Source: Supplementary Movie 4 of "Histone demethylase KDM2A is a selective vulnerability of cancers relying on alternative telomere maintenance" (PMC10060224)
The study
The authors use CRISPR/Cas9 to remove chromatin regulators, including the histone demethylase KDM2A, from human cells that maintain telomeres by alternative lengthening of telomeres (ALT) or by telomerase, and test what this does to the cells.

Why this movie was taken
To follow division in ALT#2 cells, an ALT-immortalized line from ATRX-depleted human IMR90 lung fibroblasts, transduced with sgK#1, a guide RNA targeting KDM2A. A separate movie shows the control guide. Cells were synchronized in G2 with thymidine and then the CDK1 inhibitor Ro-3306, and washed to release them before filming. Green is GFP-H2B, a histone label marking chromatin; it is overlaid on a grey transmitted-light view of the cells. Single panel; the yellow dashed square marks the mitotic event the authors point to. Methods give 5 min intervals for 8 h; the red clock starts at zero and appears to end at about 08:02:41 (h:min:s). Scale bar 100 µm.

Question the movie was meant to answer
What happens to the chromatin and to the cells, especially in the marked square, after release from the G2 block?

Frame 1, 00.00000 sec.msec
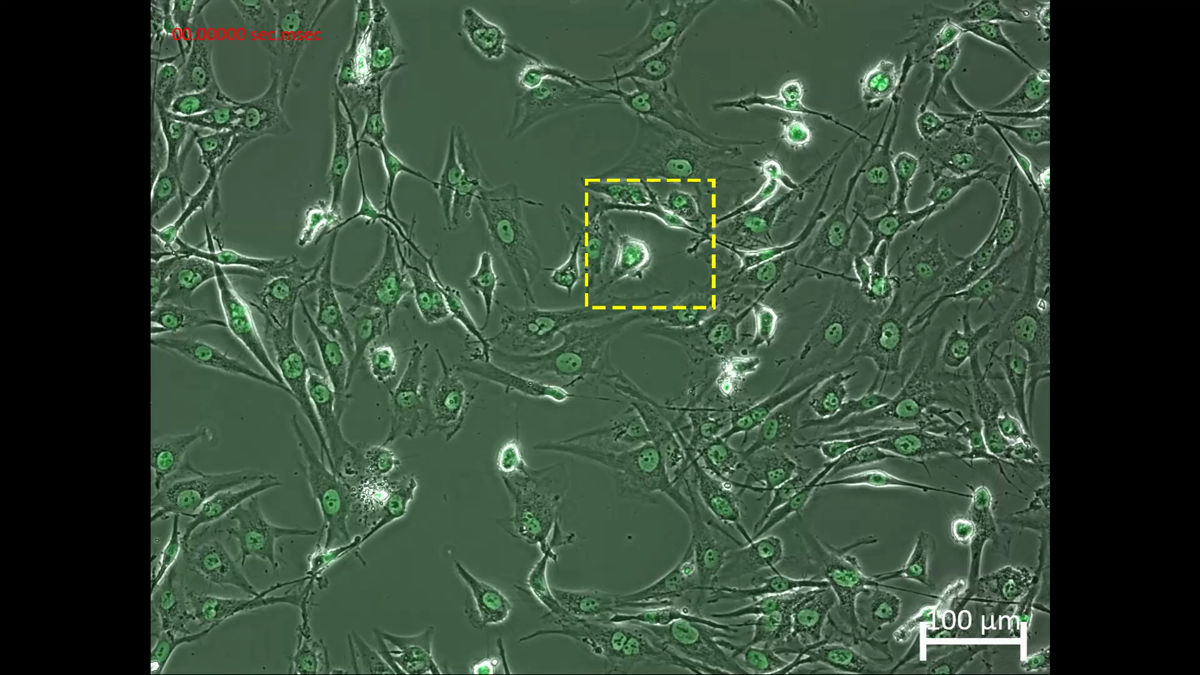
These ALT-immortalized lung fibroblasts lack ATRX, a chromatin remodeler, and, as in other ALT cells, would maintain telomeres by copying one telomere from another through homologous recombination rather than with telomerase. That can leave telomeres entangled, and they must be resolved before sister chromatids part. KDM2A removes methyl groups from histone H3, chiefly at lysine 36, so the experiment asks whether ALT cells targeted for its loss can still condense, align and separate their chromosomes. Ro-3306 holds CDK1 inactive at the G2/M border; washing it out should let cyclin B-CDK1 drive chromatin condensation, nuclear envelope breakdown and cell rounding.

Most cells still look like interphase: they are spread and spindle-shaped, and GFP-H2B fills smooth oval nuclei with dark gaps where nucleoli exclude chromatin. That fits G2, although H2B alone cannot distinguish G2 from G1 or prove that every cell was synchronized. The cell in the marked square has begun to retract and round up, giving it a phase-bright rim, and its chromatin is brighter and patchier than its neighbours', so it is probably entering mitosis. A few other cells are also rounded with bright chromatin; some may be mitotic, whereas the shrunken, highly refractile ones are more likely dying or detaching.

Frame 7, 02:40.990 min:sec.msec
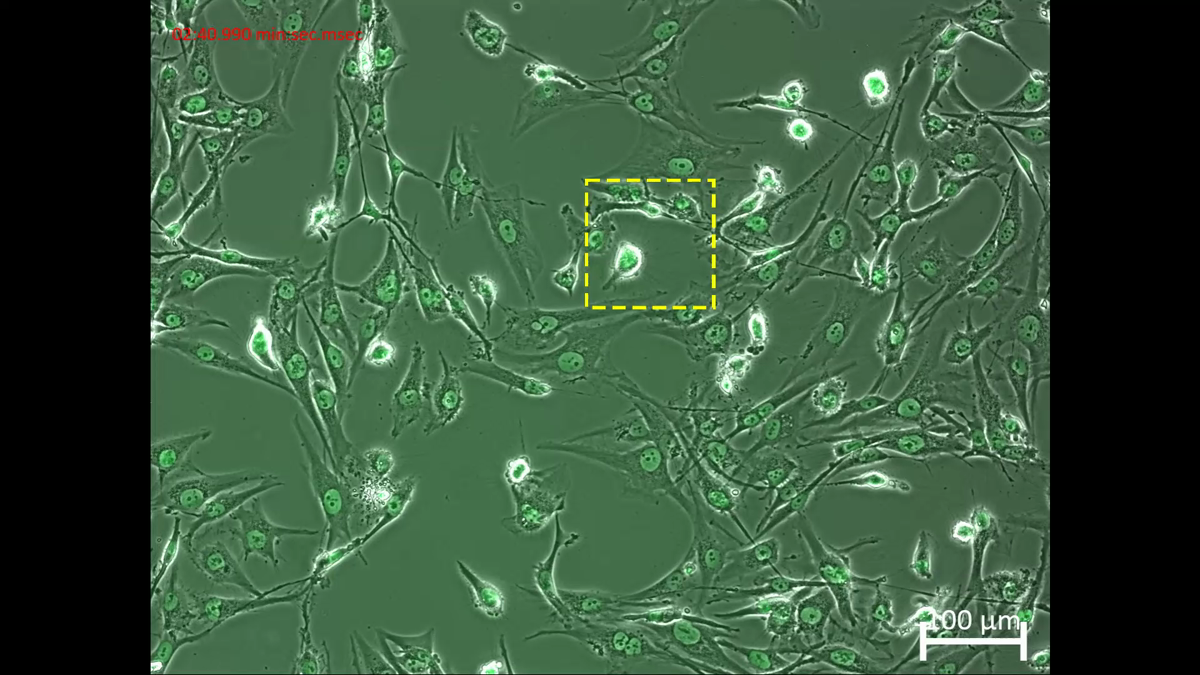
CDK1-driven mitotic entry is probably advancing in a subset of cells, though not in step across the population. The marked cell has pulled in its margins to a compact, strongly refractile body with a short tail still attached to the substrate, as expected when adhesions are dismantled and cortical actomyosin tension rises. Its H2B is concentrated in a denser mass, supporting condensation, but no metaphase plate or separating chromatid sets are resolved. A spindle-shaped cell at the left edge of the culture has likewise shortened and rounded around bright, compact chromatin, as has one toward the upper right. The whole field is brighter, so chromatin compaction is better evidence than intensity.

Most neighbours remain flat with intact nucleoli, so they have not visibly responded. Some shrunken cells have irregular, blebbed edges, more suggestive of stress or death than orderly rounding. So much reshaping is surprisingly fast for under three minutes, so rates from this first clock interval are uncertain.

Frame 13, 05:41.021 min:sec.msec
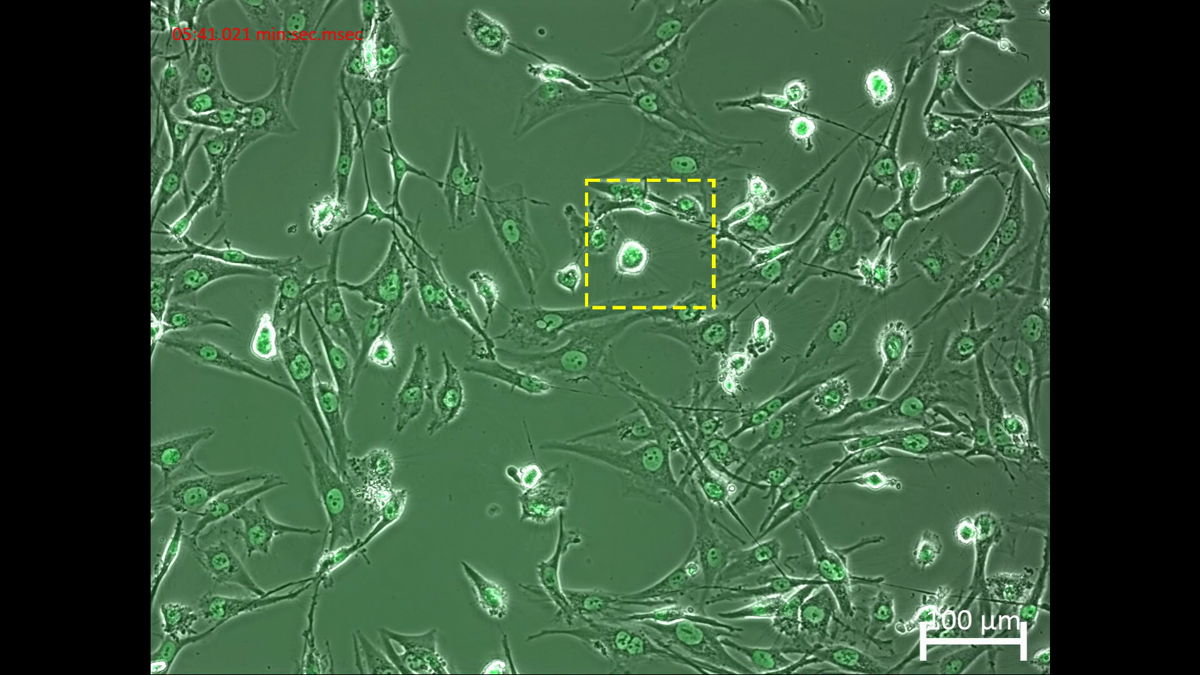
The marked cell has nearly finished rounding: its tail is gone, it is almost circular with an even phase-bright rim, and fine lines radiate over the substrate it left. These are probably retraction fibres, membrane and actin tethers that in other cells keep rounded mitotic cells anchored and help orient the spindle. Its H2B is a bright, clumpy mass filling much of the cell, which fits late prophase or prometaphase. No metaphase plate is resolved, and H2B cannot show whether the nuclear envelope has broken down. This smooth, symmetric rounding strengthens the case for mitosis over dying.

Other cells are also retracting, including the small neighbour just beside the square and a spindle-shaped cell near the scale bar. One toward the right margin is pulling in with a beaded edge, so mitosis is less certain there. A shrunken cell low in the centre has pushed out a large dark bleb, suggesting cortical failure or death. Most neighbours stay flat with visible nucleoli, so entry remains asynchronous.

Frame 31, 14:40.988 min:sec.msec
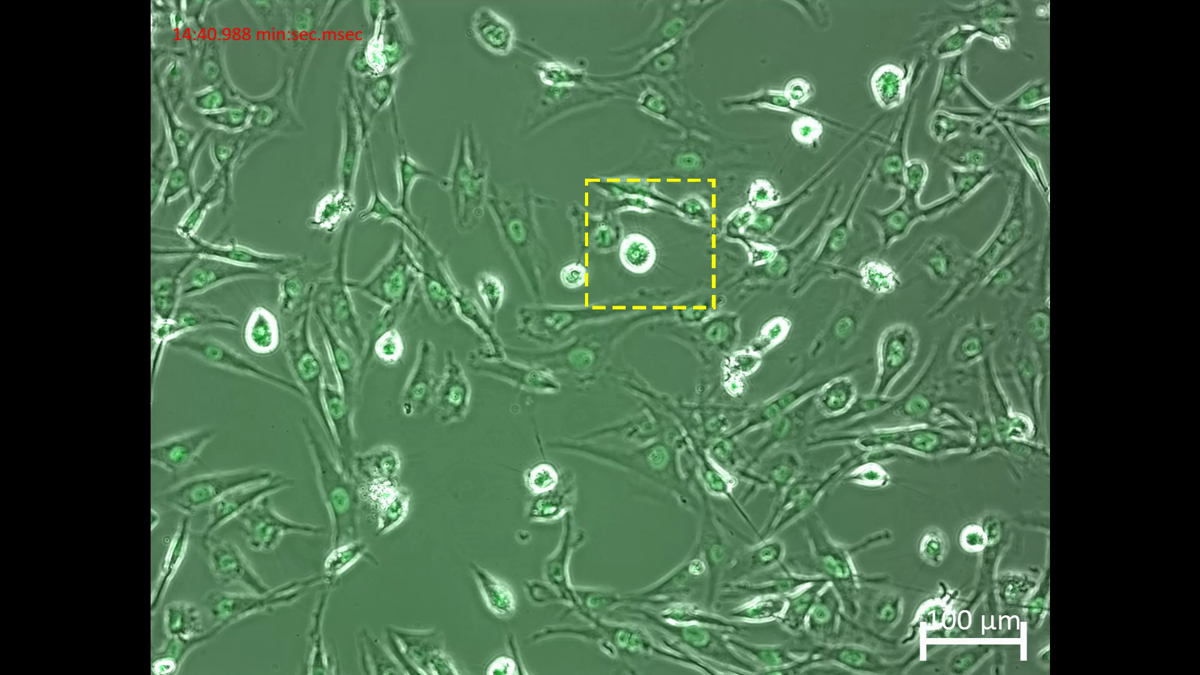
The marked cell has finished mitotic rounding while its chromatin still looks like late prophase. Its angular outline is nearly circular by about 11:42 and fully round by 14:41, as expected when cortical tension and internal pressure balance. H2B is condensed and granular but still fills a nucleus-sized area, with a dark notch at its edge that could be a persisting nucleolus. That suggests the chromosomes are condensing inside a largely intact envelope and the spindle has not yet captured them, although H2B cannot show the envelope and focus is softening. Other cells also round before envelope breakdown, so this order is normal and says nothing yet about KDM2A loss.

Other cells are rounding too: the small neighbour beside the square is now nearly circular, and the larger cell toward the upper right has become broader, with speckled chromatin. The low-central cell I suspected was dying has taken back its bleb and become a smooth sphere, so transient blebbing during rounding is now more likely. The beaded cell toward the right has compacted but remains rough-edged, so its fate is unclear.

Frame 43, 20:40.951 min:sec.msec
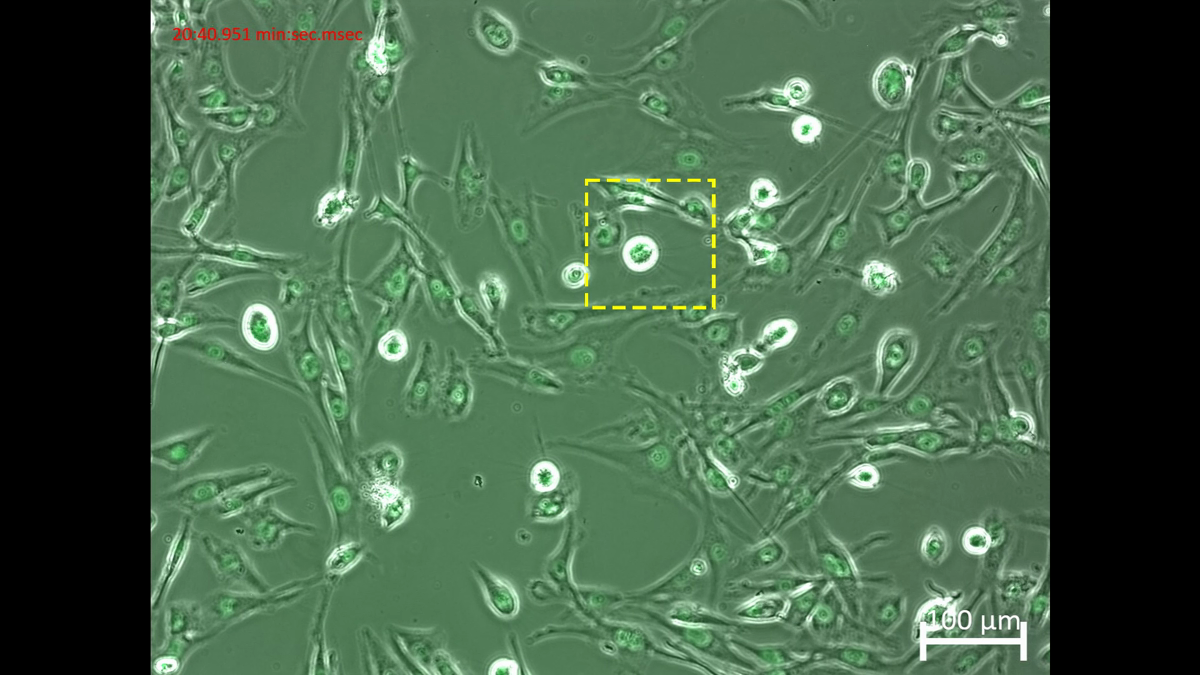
The marked cell still looks as if it is in late prophase. Its rounded cortex is stable, and its condensed H2B keeps a nucleus-sized outline with a notch at the edge, with no plate or separating sets. CDK1 is probably still driving condensation ahead of nuclear envelope breakdown, so checkpoint control of anaphase may not yet be relevant. Six more minutes is unremarkable, particularly after a CDK1 block, so this does not indicate an arrest or a KDM2A effect.

Other cells continue to enter rounding. The teardrop-shaped cell at the left has become a smooth oval around clumped chromatin, and a smaller cell to its right has lost its pointed end. The irregular cell just beyond the square's upper right corner has smoothed into a sphere, supporting the idea that rough edges can be transient here. By contrast, the beaded cell farther right stays knobbly, making orderly mitosis less likely. The large upper-right cell has lost much of its bright halo, probably by flattening, though focus may contribute. Most neighbours remain spread with interphase nuclei.

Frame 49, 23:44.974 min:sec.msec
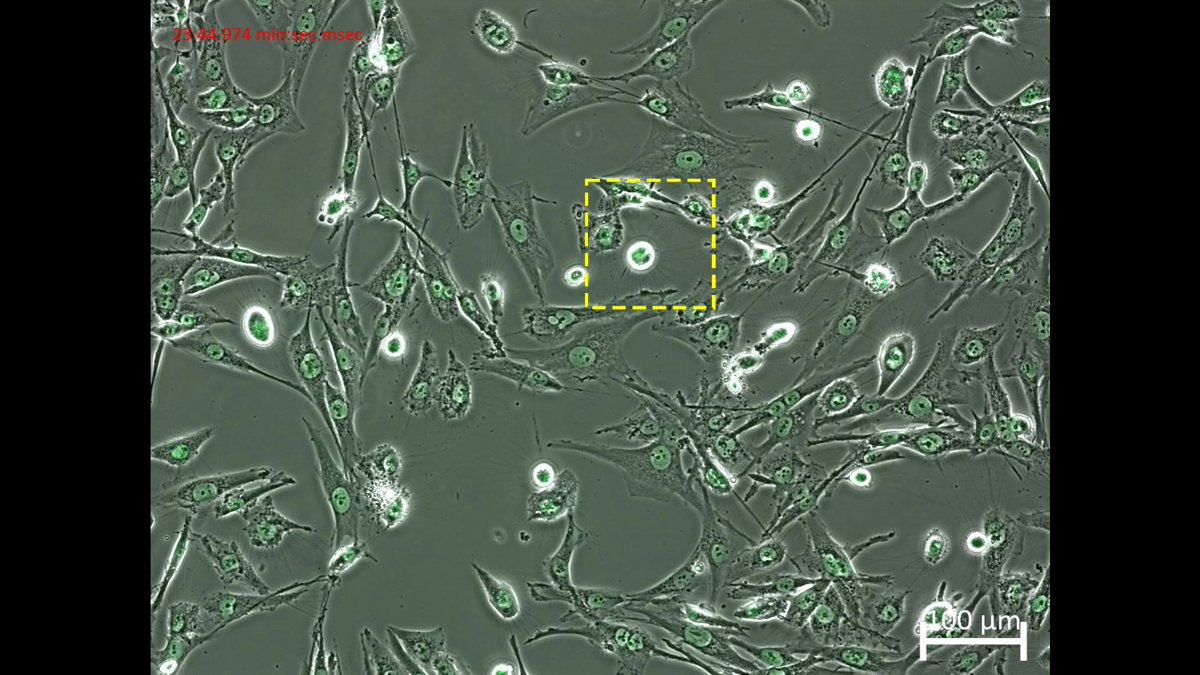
The marked cell shows no clear mitotic progress over these three minutes. It remains round and anchored, with fine retraction fibres still spreading over the substrate. The chromatin looks smoother and smaller, but focus has sharpened toward the substrate, so this cannot be read as plate formation or decondensation. In the sharper view H2B still fills a rounded, notched area like a condensing nucleus, which favours late prophase; an early prometaphase cannot be excluded. The other rounded cells also keep their shapes without visible separation, and the knobbly cell farther right remains irregular.

The same focus shift shows the unresponsive majority more clearly: these fibroblasts are broadly spread, with granular cytoplasm, intact oval nuclei and sharply excluded nucleoli. They have not visibly entered mitosis despite washout, fitting incomplete synchrony or delayed entry. Given this focus sensitivity, my suggestion that the large upper-right cell was flattening is weaker than I implied.

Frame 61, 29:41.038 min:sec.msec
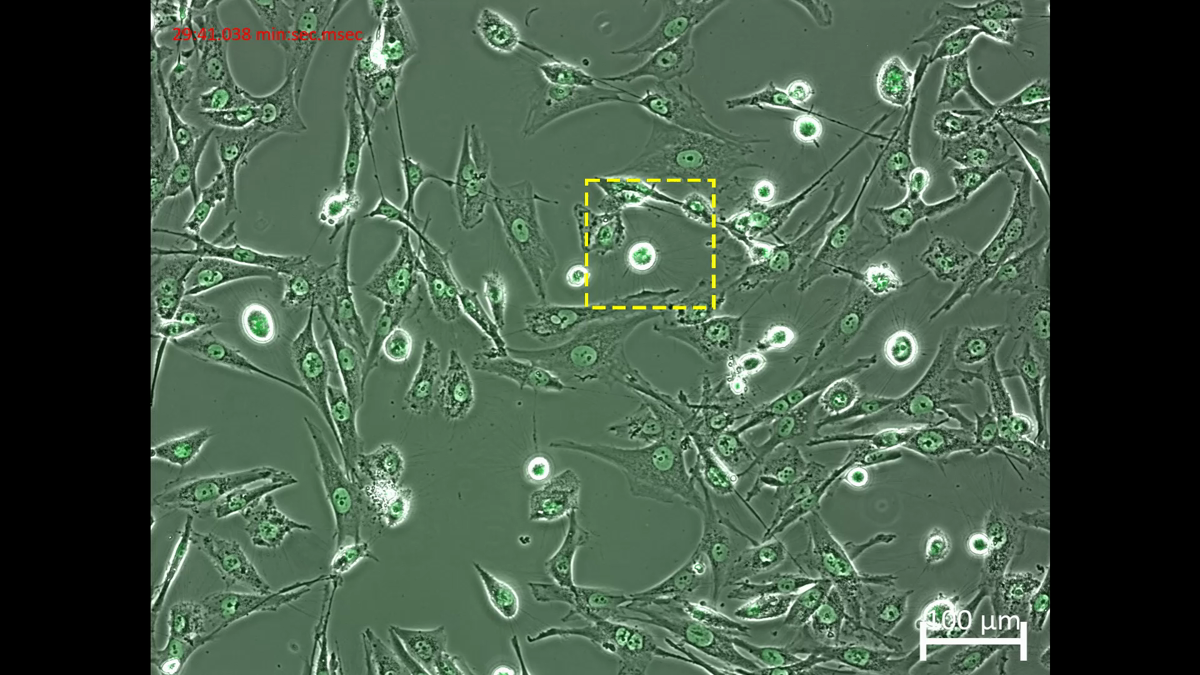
Another cell has joined the asynchronous mitotic entry, while the marked cell appears to be completing prophase. The teardrop-shaped cell to the right of the square loses its pointed tail by the 26-minute clock reading and is a smooth oval by 29:41, leaving fine fibres on the substrate. Its H2B sits in bright clumps around a dark hollow, so CDK1-driven adhesion loss and cortical tension probably accompany condensation within the nucleus. This late start is consistent with uneven release from the G2 block.

The marked cell's H2B is growing lumpier but keeps its nuclear size and notched edge, with no plate or separation. It has been round for roughly 18 minutes of clock time, but probably has not yet broken down its nuclear envelope, so neither arrest nor a KDM2A effect can be claimed.

The elongated refractile cell nearer the square has shortened into a compact body, but its debris-laden neighbours make dying or detachment as plausible as mitosis. The knobbly cell remains irregular, and most spread cells keep interphase nuclei.

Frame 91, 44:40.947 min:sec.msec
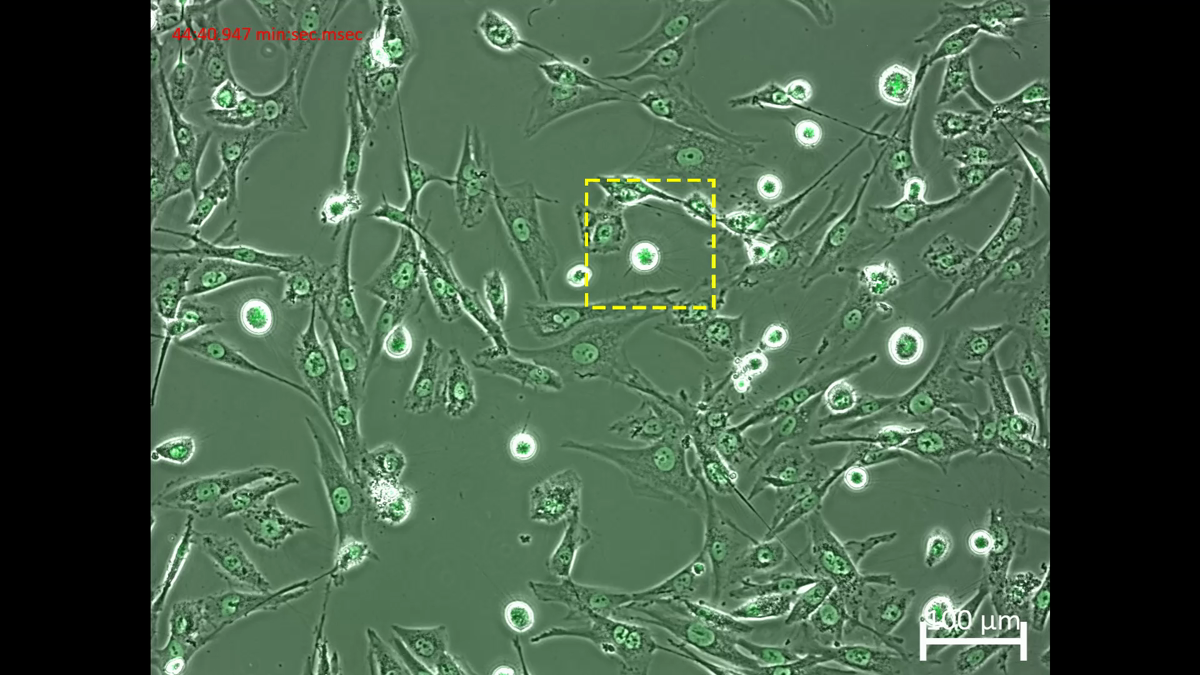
The marked cell passes from prophase into prometaphase. Between about 32:41 and 35:41 its H2B abruptly collapses from a nucleus-sized mass to a smaller, star-shaped one, its area falling by about 40 per cent as it brightens, while interphase nuclei nearby do not change. Nuclear envelope breakdown is the likely cause, letting spindle microtubules reach the chromosomes and gather them. The mass then stays ragged and undivided to 44:40. Only about ten minutes have passed since that step, so waiting here is normal and an arrest or KDM2A effect cannot be inferred.

More G2-blocked cells are probably entering mitosis. The teardrop-shaped cell at the bottom of the field pulls in its point and becomes a sphere by about 45 minutes, and cells near the left edge and upper left are retracting, as expected when rising CDK1 activity loosens adhesions and stiffens the cortex.

The large upper-right cell has contracted and regained its bright rim, so my flattening suggestion was wrong. The compact body near the square is now smoother and rounder, making mitosis more plausible there. The low-central sphere shifts steadily by about a cell diameter, roughly toward its thin tether, suggesting weak anchorage and perhaps residual fibre tension.

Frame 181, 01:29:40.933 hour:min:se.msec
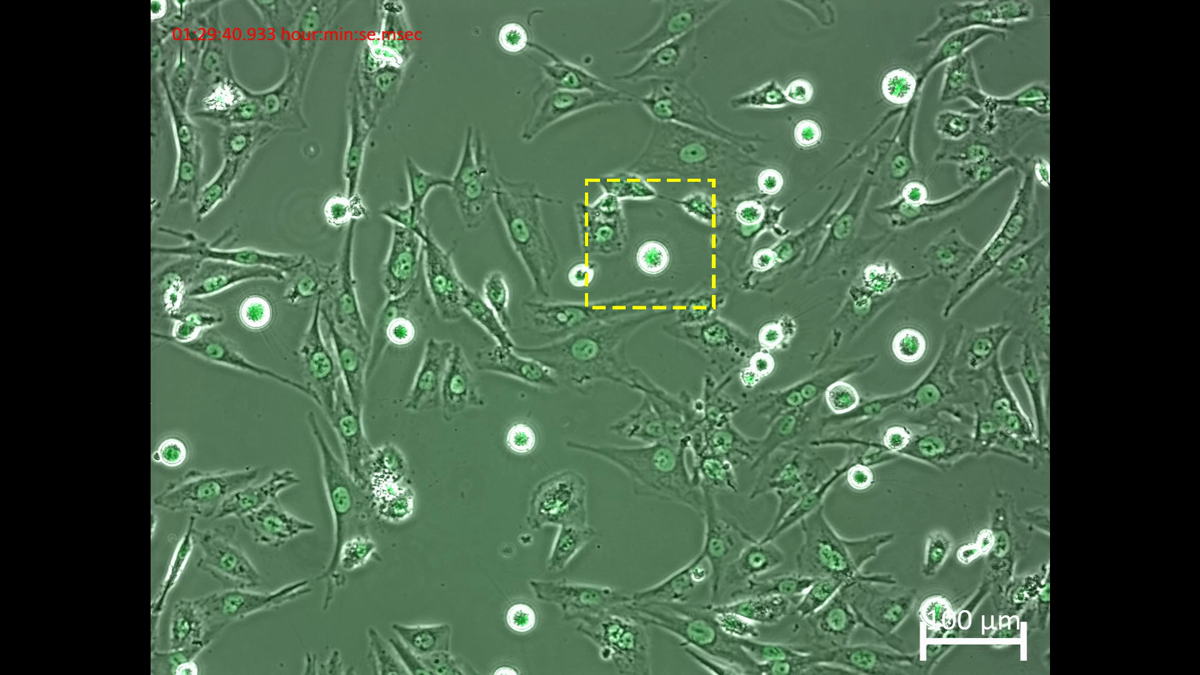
Chromosomes separate in one cell while most others still wait. In the small round cell at the lower right, one H2B mass at about 1:17 becomes two by 1:20 as the cell elongates and pinches, so the spindle checkpoint can be satisfied and anaphase completed here despite the guide. The pair is still joined and refractile at 1:29.

The large sphere right of centre shows the step before: its scattered H2B gathers into a bar by about 0:59 and keeps it, as expected of a metaphase plate seen edge-on. Sisters do not part within this half hour, so either the last kinetochores are unattached or anaphase is delayed for another reason.

The marked cell keeps one H2B mass, irregular rather than clearly bar-shaped. It has spent about 55 minutes since its chromatin collapsed; human cells often divide within about an hour, so delay is only beginning, and recovery from Ro-3306 can also slow mitosis.

More cells round up: the one at the top centre, another near the left edge and one just outside the square's upper right corner. A cell at the upper left contracts but becomes a ragged, blebbed cluster by about 1:05 with shrinking H2B, suggesting death without ever forming a smooth sphere.

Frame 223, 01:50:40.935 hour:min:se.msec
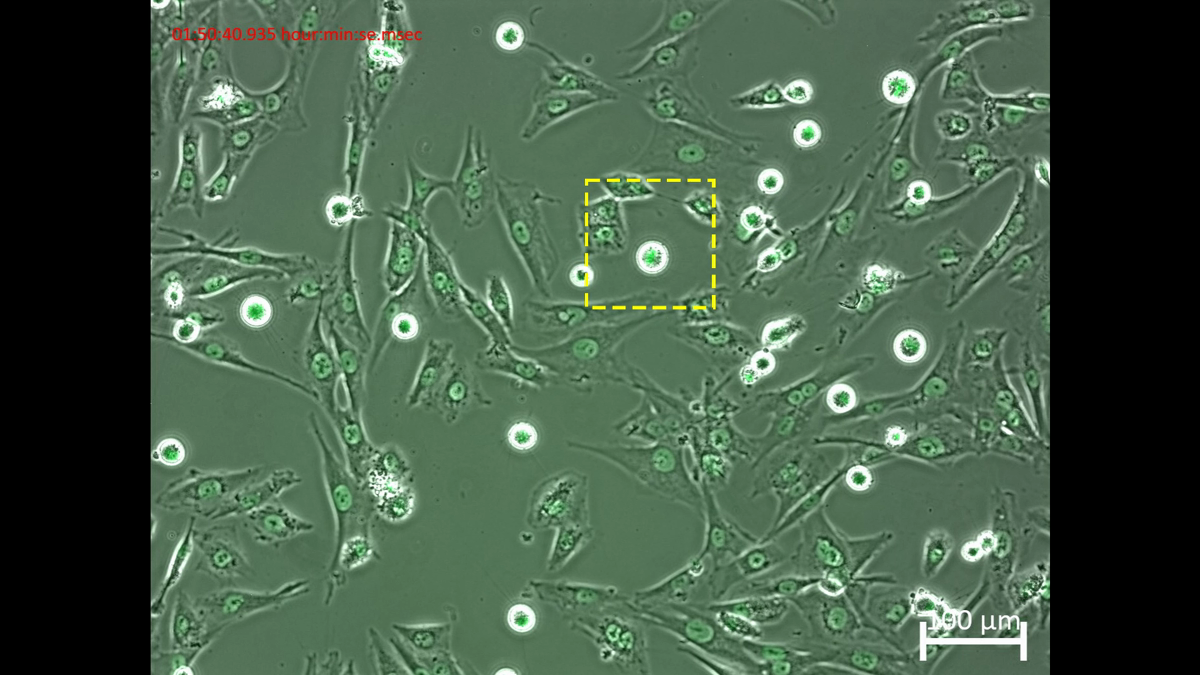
The marked cell is aligning its chromosomes. Its H2B, an irregular mass until about 1:38, becomes a distinct bar by 1:44-1:50, nearly twice as long as wide, as expected when spindle microtubules bring chromosomes to a metaphase plate seen edge-on. No separation follows, so anaphase remains blocked about 75 minutes after the chromatin collapsed.

The cell beneath the scale bar goes further. Its bar-shaped H2B splits into two diverging masses between about 1:41 and 1:47 while its smooth outline breaks into blebs. That is probably anaphase with a poorly controlled cortex, not simple death, though the scale bar hides part of it.

By contrast, a rounded cell right of centre shrinks and blebs from about 1:35-1:38 as its H2B condenses to a small dot with no pair, which fits apoptosis.

The debris-laden cell below and right of the square elongates from about 1:41 around one H2B mass, so it may be leaving mitosis without separating sisters. Entry continues as the polygonal cell right of centre becomes a sphere. The two-lobed pair at the lower right develops rounder lobes, each with H2B, supporting division, but has not respread.

